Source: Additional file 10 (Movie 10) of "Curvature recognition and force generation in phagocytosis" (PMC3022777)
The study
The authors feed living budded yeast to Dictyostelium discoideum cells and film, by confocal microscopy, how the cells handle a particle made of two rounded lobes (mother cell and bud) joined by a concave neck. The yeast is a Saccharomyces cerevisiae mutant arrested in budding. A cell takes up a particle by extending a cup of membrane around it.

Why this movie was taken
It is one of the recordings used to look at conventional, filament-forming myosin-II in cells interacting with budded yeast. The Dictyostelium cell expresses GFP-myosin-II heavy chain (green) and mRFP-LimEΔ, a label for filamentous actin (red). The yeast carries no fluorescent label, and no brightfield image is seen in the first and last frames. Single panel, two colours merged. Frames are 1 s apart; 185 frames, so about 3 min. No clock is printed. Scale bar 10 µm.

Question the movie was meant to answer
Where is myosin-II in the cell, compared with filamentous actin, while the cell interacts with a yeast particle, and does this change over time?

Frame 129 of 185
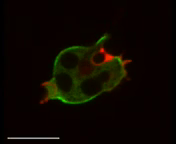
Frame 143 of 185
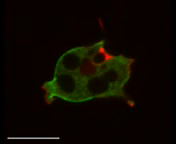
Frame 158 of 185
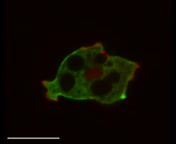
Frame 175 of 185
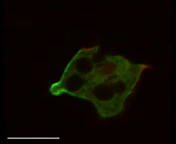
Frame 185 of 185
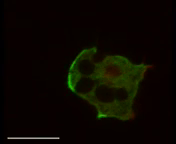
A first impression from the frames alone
A LimEΔ bar crosses the bud mouth where the yeast neck should pass, then vanishes before the mouth opens. Until about frame 132 the neck LimEΔ is a spot on one side and a wedge on the other, as expected for a collar cut in section. By frames 143–153 it forms a nearly continuous bar across the outward side of the bud, while the bud's inner wall has lost most LimEΔ. A true mid-plane cut should leave a gap for the neck. The bar could be an oblique cut through the collar, or actin sealing or squeezing a mouth from which the yeast had already slipped, or a septum formed by cutting at the neck. The mother lobe's wrapping membrane had withdrawn by then, so the yeast may have left earlier than frame 167. This affects when release occurred and what the neck actin was doing.

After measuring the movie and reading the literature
Actin bar at yeast neck is a collar
The bright actin bar seen across the mouth of the small cup is most likely the usual actin collar around the yeast neck, shrinking and dissolving before the yeast is let go, because two other releases filmed with visible yeast show the same bar while the neck is still inside.

What cannot be tested comes first: the yeast is unlabelled and there is one plane, so nobody can see in this movie whether a neck ran through the bar.

The first reader saw LimEΔ, the actin label, form a bar across the mouth of a small cup at frames 143-153 and asked whether it marks a seal, a cut, an early escape, or an oblique view of a collar. In this one event the bar is real as an appearance but neither sudden nor solid. Two peaks remain. The dip between them fills from about 0.3 of the weaker peak (frames 103-118) to 0.51-0.61 (133-142), before the stated window; everything then fades and is gone by about 160. The peaks approach from 1.9 to 1.3 µm. Isotropic spots leave 20-27% unexplained signal between them late on; spots of free width leave none. The reader is right that the bud's inner wall loses label, and that the bar vanishes before the mouth opens, at about 167-169. The hole keeps its size to 162.

Other movies with visible yeast decide how to read a bar. In Movie 1, 2 of 2 releases show a bar across the neck with the mother outside and the bud inside; the bar shortens and fades, and the two-lobed yeast then comes out whole. Movie 3 shows a bar across an intact neck before the cell swallows the joined particle. Two of 2 severings in Movies 1 and 2 show it as well. So 5 of 5 brightfield LimEΔ necks have a bar, whatever the outcome: it signals neither escape nor cutting. Against this, the release in Movie 8, with MyoB and ArpC1 labels, keeps a clear gap, and Movie 1 came from a different microscope, so continuity of the bar is not directly comparable.

The paper shows this kind of event already: a bow-tie before release in Fig. 1a, and neck label lost before release in Fig. 3b-e. Fig. 10 shows the same experiment. What it does not discuss, in the passages I read, is this bar or its shortening.

I conclude, at about 88%, that this is a neck collar seen through a section of finite thickness, shrinking and dissolving before release. The reader's oblique-collar option is supported; seal and septum are not. Whether the shortening is constriction or loss of the outer wedge is untested, and an earlier departure of the yeast is not excluded. Compression blurs the gap, and the opening near 168 coincides with a likely keyframe. Interest is low.

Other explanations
(1) Actin closing or squeezing a mouth from which the yeast had already slipped: about 7%. For: peaks approach 1.9 to 1.3 µm and excess bridge 20-27%. Against: in 2 of 2 brightfield releases the bud is still inside while the bar is bright and leaves after it fades; hole size steady to 162. A fluid-filled pocket of constant size is not excluded; no yeast outline could be recovered here.
(2) Severing with a septum: about 2%. For: in 2 of 2 severings (Movies 1, 2) the bar becomes solid and short (ratio 1.0 at Movie 1 frames 231-233 and Movie 2 frame 154). Against: solidity is not specific, since Movie 1's first release also reaches 1.0; here the ratio stays at or below 0.61 and the bud compartment opens to the outside.
(3) Bar made wholly by focal drift or compression: about 3%. For: blocky red channel, likely keyframes. Against: gradual over more than 20 s, hole size steady. These do add to its apparent continuity.

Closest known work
PMC3022777 (source; opened): nearest. Same cells, prey and label; neck bars, release and loss of actin before release are shown; left as new is only the measured approach of the two peaks in one event. PMC8585483 (opened, passages): macrophage actin rings squeeze soft beads, sometimes ending in sudden release ('popping'); different cells, deformable targets, and myosin-II enriched at the squeezed site in partial eating. PMC5897098 (not opened, abstract only): stable actin cuff around Candida hyphae at an unsealed phagosome. PMC2851664 (not opened, abstract only): coronin marks disassembling actin in Dictyostelium waves.

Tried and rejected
Yeast outline in high-gain averages: only compression blocks, so departure time stays open. Hole tracking started off target; valid only from about frame 96. Some automatic Movie 3 profiles picked wrong peaks (separations of 2-6 or 21.5 px); images used with them. Resolution estimates from thin protrusions were inconsistent (0.14-0.75 µm) and dropped. In Movie 1 the frame-70 measurement jumped to another spot and is not used. My earlier statement that a fully solid bar marks severing is withdrawn: Movie 1's first release reaches the same ratio. Movies 4, 5, 6, 7 and 9 were not opened.

